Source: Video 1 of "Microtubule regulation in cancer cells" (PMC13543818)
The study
The author uses live fluorescence microscopy and computer tracking of growing microtubule ends to compare microtubule behaviour in cultured cancer and epithelial cells, in interphase and in division, under different genetic changes and drugs.

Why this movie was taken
The file has no caption; by its number and the text it should show MDA-MB-231 cells, a human triple-negative breast cancer line, treated with siRNA against MYC, an oncogene overexpressed in this line. The text cites Videos 1 and 2 together and also mentions adding a B-RAF or an EGFR inhibitor; whether this file includes an inhibitor is not stated. Single greyscale panel, no printed clock or scale bar. The signal is most likely fluorescently tagged EB1, which binds growing microtubule plus ends and appears as moving comets; the tag is not stated for this movie. There are 120 frames; the paper gives 0.5 s intervals for one minute for its organoid movies, but the interval here is not confirmed.

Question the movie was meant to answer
What are the size, motion and orientation of the mitotic spindle over time in a dividing cell after MYC knockdown?

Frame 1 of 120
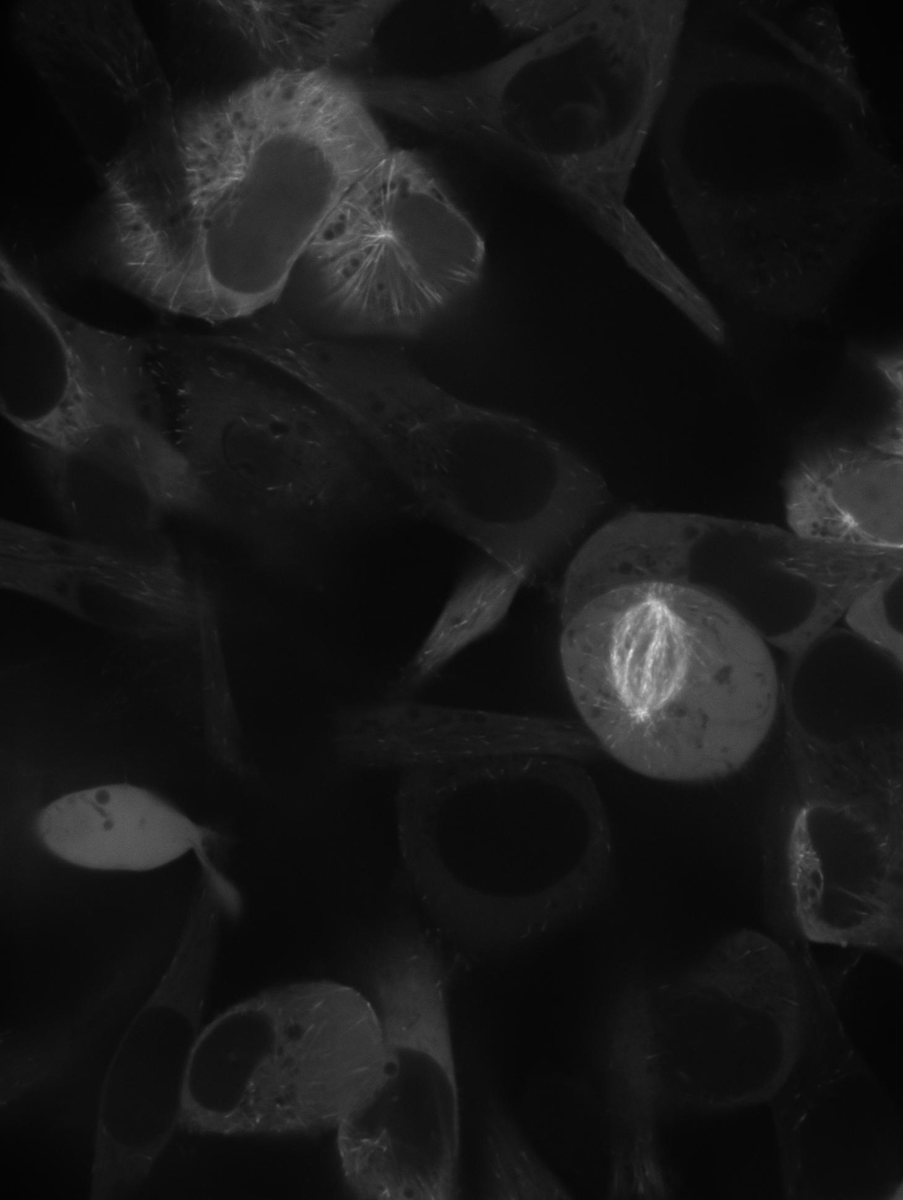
The dividing MDA-MB-231 cell has built a bipolar spindle, probably at or near metaphase: bowed microtubule bundles run between two focused poles in a rounded cell, with no cleavage furrow. The chromosomes are unlabelled, so their alignment can't be judged. The tag is probably EB1, which binds the growing plus ends of microtubules. Its signal is dense in the spindle because many ends polymerise there, while unbound protein probably gives the cytoplasm its even glow.

In mitotic cells generally, kinetochore fibres hold chromosomes, overlapping microtubules and motors set spindle length, and astral microtubules reach the cortex, where dynein pulls to position and orient the spindle. Here the spindle sits well off-centre: one pole lies beneath the cortex with a gap of only about a fifth of the spindle's length, the other has roughly twice that, and most of the cytoplasm is to one side. Short astral streaks surround both poles. Cortical pulling could be unbalanced, but a single frame can't show that, or whether MYC loss is responsible.

Interphase neighbours keep their nuclei, and one beside a large bright cell radiates microtubules from a focused centrosome. Long streaks in the brightest cells may mean high expression spreads the tag along the lattice.

The movie tests whether this spindle holds its length, place and angle after MYC knockdown.

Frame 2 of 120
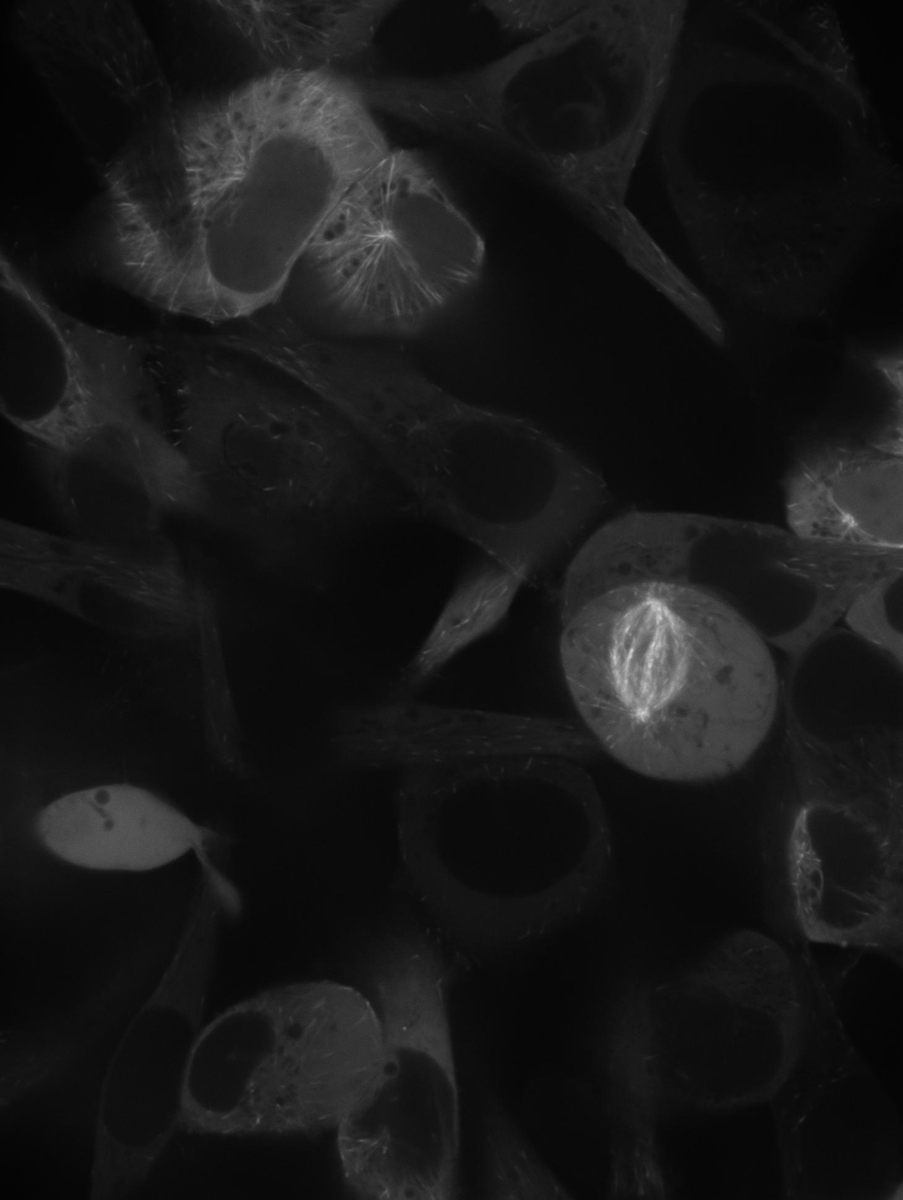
The spindle keeps its length, angle and off-centre place over this single step: both poles stay where they were, one still close beneath the cortex, and no furrow has formed. What changes is inside it. The bright segments along the bundles and the fine astral streaks between the poles and the nearby cortex are slightly rearranged, as expected if microtubule ends keep growing and being replaced within a structure that holds its overall shape. Two frames can't tie any one streak to its successor, so growth speed and direction remain unread.

If the interval is the unconfirmed 0.5 s, growing ends, which typically advance roughly 0.1–0.2 µm in that time, would barely shift, and whole-spindle movement would be harder still to see. This stillness therefore doesn't yet show that cortical forces are balanced, or what MYC loss does. The interphase neighbours keep their arrays and centrosomes in place.

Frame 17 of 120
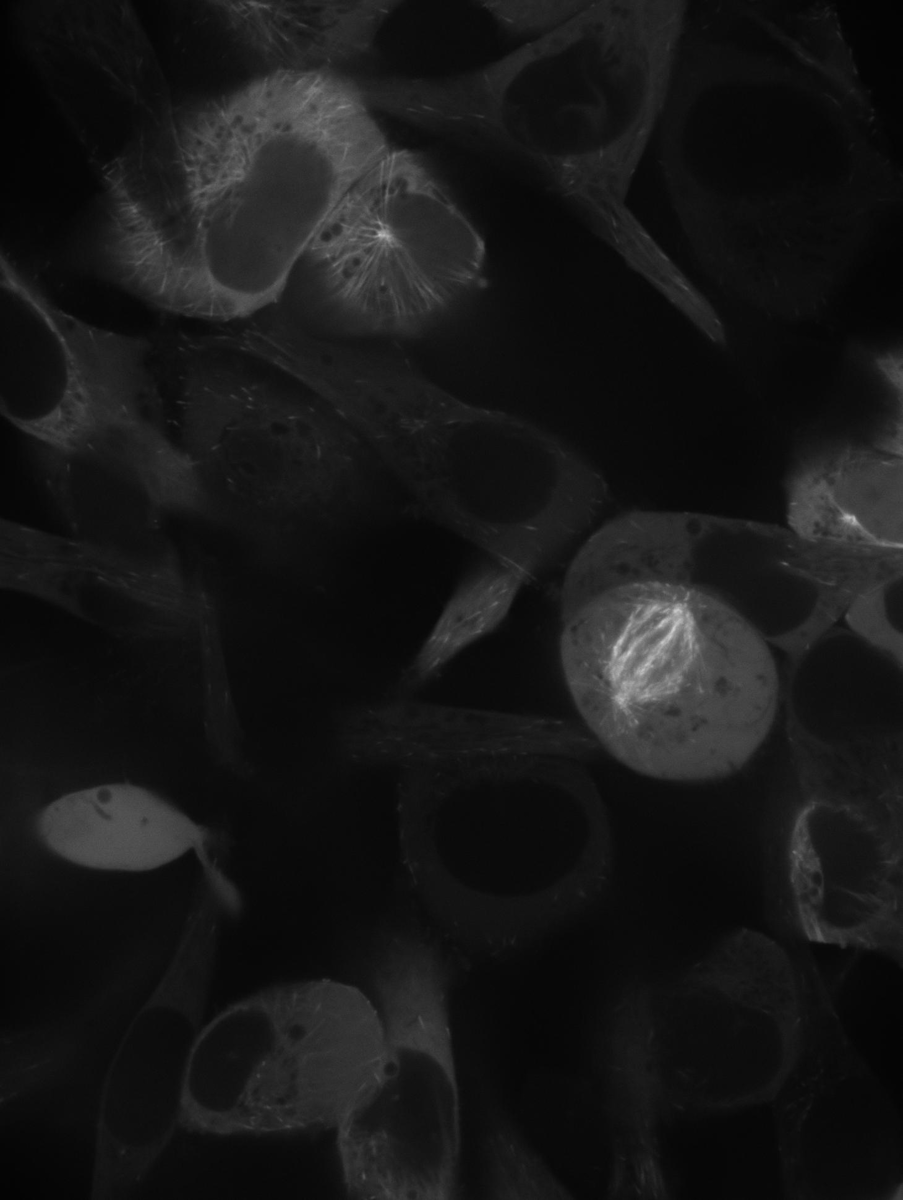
The spindle rotates: it swings about 25° in the plane, with both poles moving in opposite directions around a nearly fixed midpoint. The turn starts slowly, speeds up around the middle of the interval and is still under way. Because the cell outline and the interphase neighbours stay put, the spindle is turning within the cell. One pole slides along the cortex it sits beside, while the other moves closer to the side cortex, trailing astral streaks.

A torque of this kind would come from unequal pulls on the astral microtubules, probably by cortical dynein, though pushing by growing ends could contribute. The spindle now lies nearly straight across the cell's slight long axis, against the usual shape-guided alignment. Its projected length falls by only about 4% and both poles look a little less focused, which could be tilt out of focus rather than shortening. No furrow or pole separation suggests anaphase. The fastest stretch is about 2° per frame; at 0.5 s per frame this would be about 4° per second, remarkably fast, and without a control, MYC loss can't be credited.

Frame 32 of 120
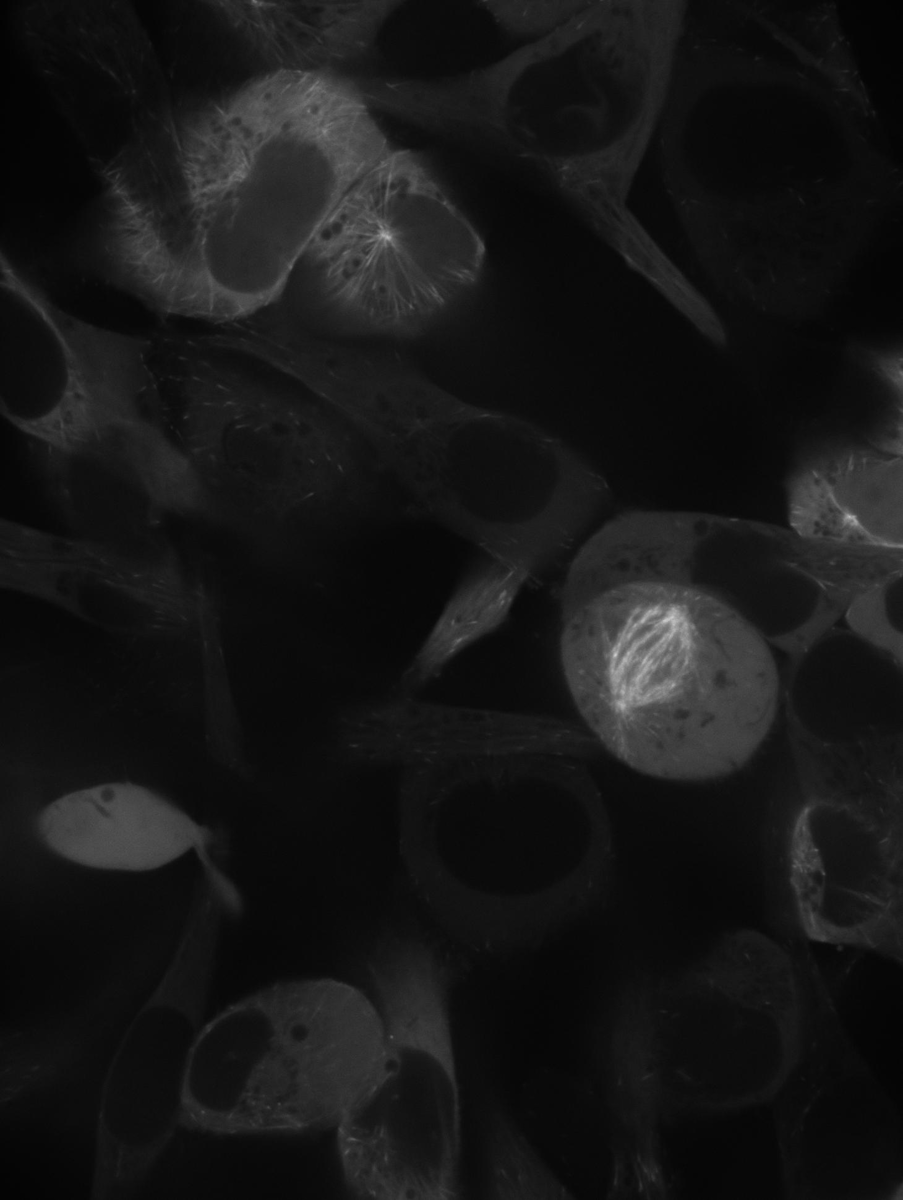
The spindle reverses its swing. It turns another 7° or so in the first direction, slows to a halt around frames 23–26 at a little over 30° from its starting angle, then turns back about 10° and is moving fast again as the interval ends. The near-match in angle between the two ends of the interval therefore hides a turning point. The net torque has changed sign: the side that was winning has probably lost some cortical grip, or the opposite side has gained some; tag signal alone can't separate these.

The two poles do not behave alike. The inner pole loses its focus at the turning point and then leads the reversal, travelling about twice as far as the outer pole. A fan of astral streaks from it reaches the nearby side cortex by frame 28, and the pole moves along the line of that fan. Pulling by cortical dynein along these microtubules would fit. The outer pole draws back slightly from its own cortex.

Projected length drops by about a tenth at the turning point and partly recovers on the way back. Together with the blurred inner pole this suggests that the spindle tilts out of the focal plane as it swings. The bundles keep rearranging and no furrow appears, so nothing suggests anaphase. The spindle remains off-centre.

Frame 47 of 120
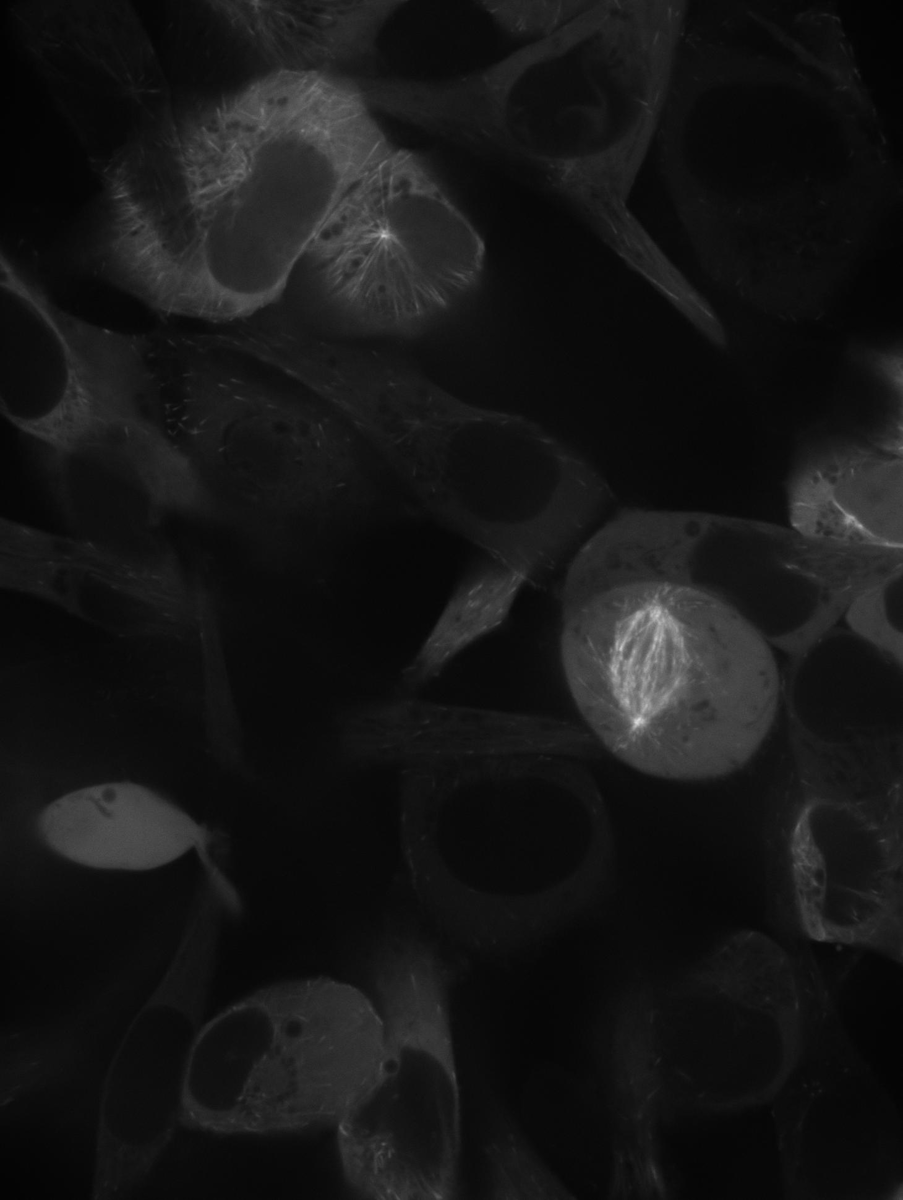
The spindle completes its swing back. It turns about 20° further in the return direction, which brings it to within a degree or two of its starting angle, then nearly stops for the last few frames. The turn is fastest at the start, at about 2° per frame: the outer pole slides back along its cortex, while the other pole swings away from the side cortex. The whole first cycle of this rocking has taken a little over 40 frames, with outward and return legs of similar size, both a little over 30°.

In other mitotic cells, cortical dynein can drive oscillations when pulling on one side detaches under load and the opposite side takes over; astral pushing could add to this. Dynein is not imaged here, so this is a guess.

The inner pole regains a very sharp focus with astral streaks and projected length recovers by nearly a tenth. Both reverse what happened on the outward swing, favouring tilt out of the focal plane over a lasting loss of pole focus. The midpoint also shifts a little, by several percent of the spindle's length, away from the outer cortex, but remains off-centre. No furrow forms, so there is no sign of anaphase. The axis lies less across the cell's long axis, though still oblique.

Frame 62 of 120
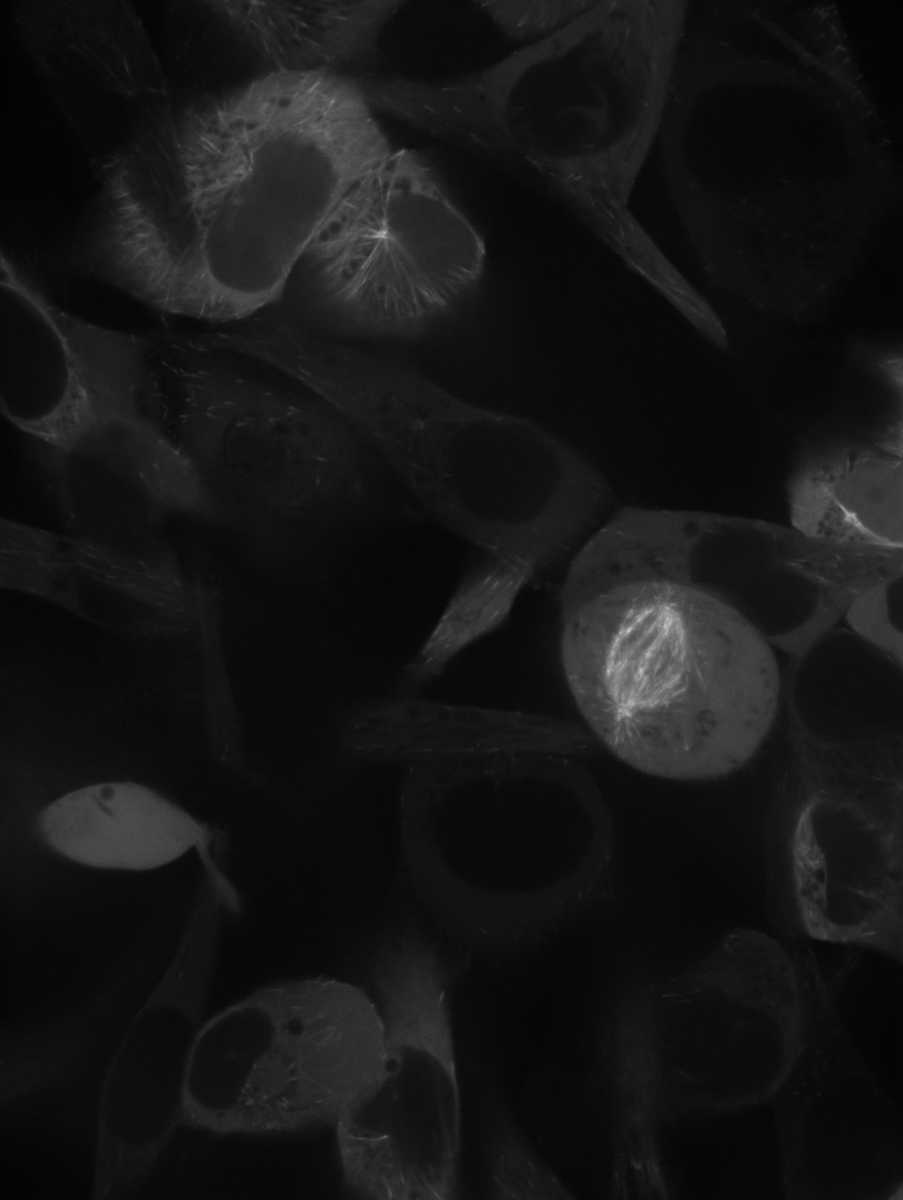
The spindle reverses again and swings about 15° in the direction of its first turn, so the rocking has begun another cycle. It holds its angle for the first third of the interval, then speeds up and is still turning at the end. The outer pole slides along its cortex and draws slightly inward, while the opposite pole moves toward the side cortex with its astral fan pointing that way. The cell outline stays put.

A return to the same path suggests alternating force, probably cortical pulling that builds, lets go and re-engages, though astral pushing is not excluded. The two swings in this direction start roughly 45 frames apart, or some 23 s at the unconfirmed 0.5 s. Comets in the neighbours offer a rough check: they advance about 1% of the mitotic cell's diameter per frame. If that cell is about 20 µm across, a guess, this is 0.2 µm; with EB1-marked ends in other mammalian cells growing at about 0.1–0.3 µm/s [PMC13322201], an interval near a second is plausible, and a much longer one is not.

Projected length drops by up to a tenth and the inner pole broadens, as in the first swing. That pairing favours an out-of-plane tilt accompanying the turn, though slight shortening is possible. No furrow or anaphase elongation appears.

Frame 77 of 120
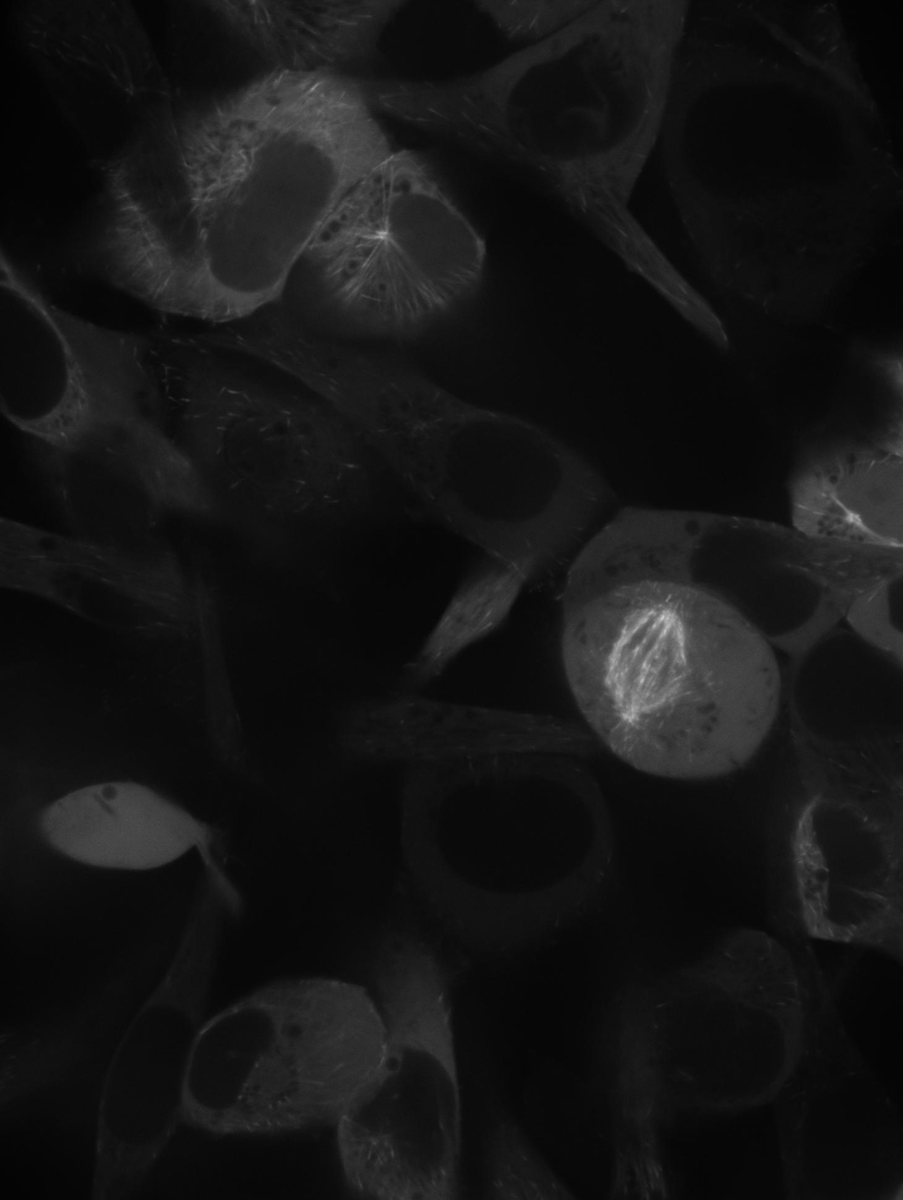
The spindle finishes its second swing and reverses again. It turns only another 2–5° in the first direction, lingers there for several frames, then swings back about 6–7° over the last third of the interval and may still be turning. The inner pole leaves the side cortex and the outer pole slides back slightly along its own, so a second rocking cycle is under way. The midpoint stays off-centre.

The astral fan still reaches toward the side cortex during the pause and looks shorter as the inner pole retreats. This fits a cortical grip that holds, then weakens, probably involving dynein, although astral ends growing into the nearby cortex could push the pole away just as well. The second swing reached a little under 20°, against more than 30° for the first, which may mean damping, but two cycles are too few to tell.

The inner pole sharpens again as the return swing begins, while the outer pole changes little, so the tilt that accompanies each outward swing again seems to flatten on the way back. Length stays nearly constant, with no sign of anaphase.

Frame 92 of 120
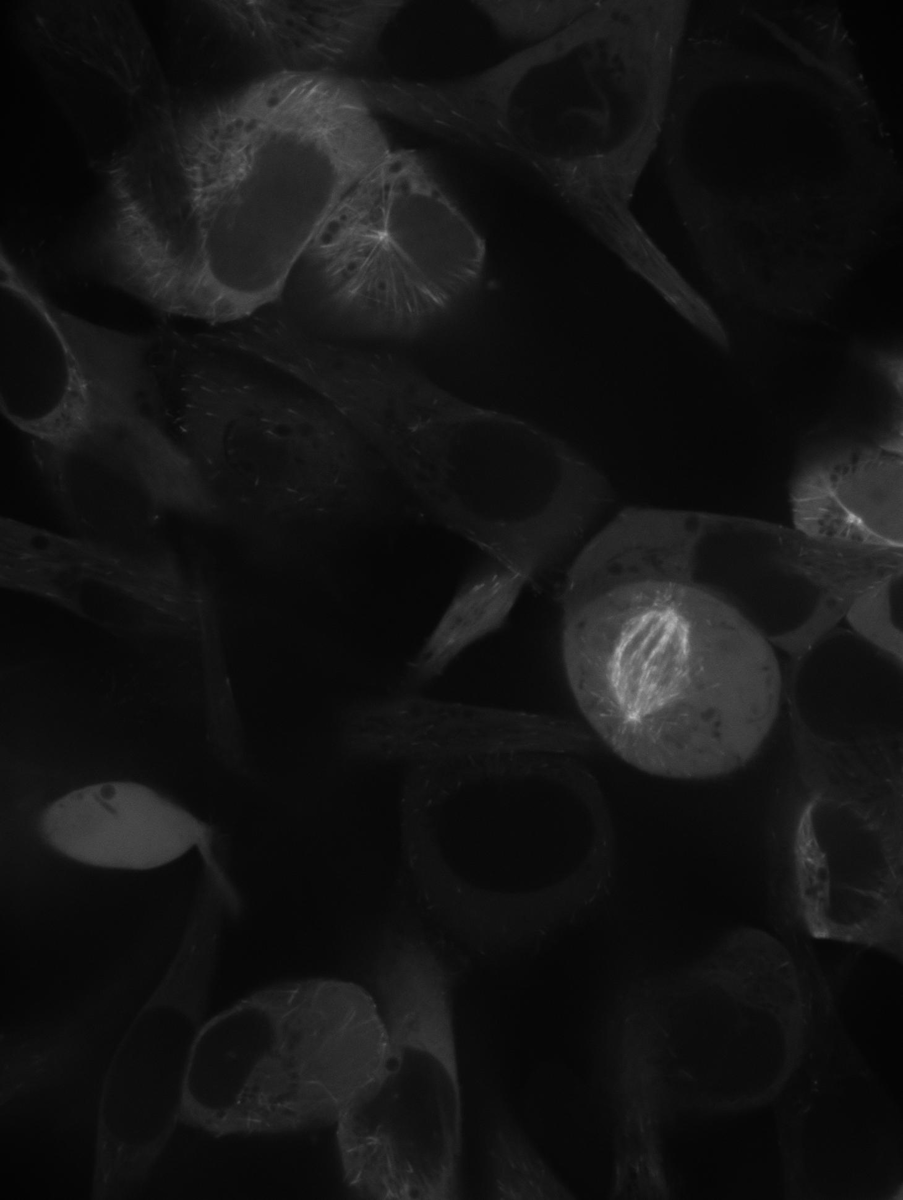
The spindle stops rocking and holds its angle. The return swing adds only a degree or two after frame 77, and over these 15 frames the axis then changes by no more than a few degrees, edging slightly back the other way at the end. This is longer than the earlier pauses between swings. With successive swings of roughly 33°, 33°, 18° and 8°, it strengthens the case for damping, although another swing could still follow.

Opposing cortical pulls on astral microtubules have probably come closer to balance, or fewer grips are engaged at once; the tag can't tell which. The forces have not vanished: the inner pole sharpens further during the pause, with short astral streaks all around it that increasingly include ones toward the side cortex. Those streaks and the spindle bundles keep rearranging, so microtubule growth probably continues through the pause.

The whole spindle may drift slightly away from the side cortex, by a few percent of its length, but remains clearly off-centre and oblique. Length is steady and no furrow forms, so there is still no sign of anaphase.

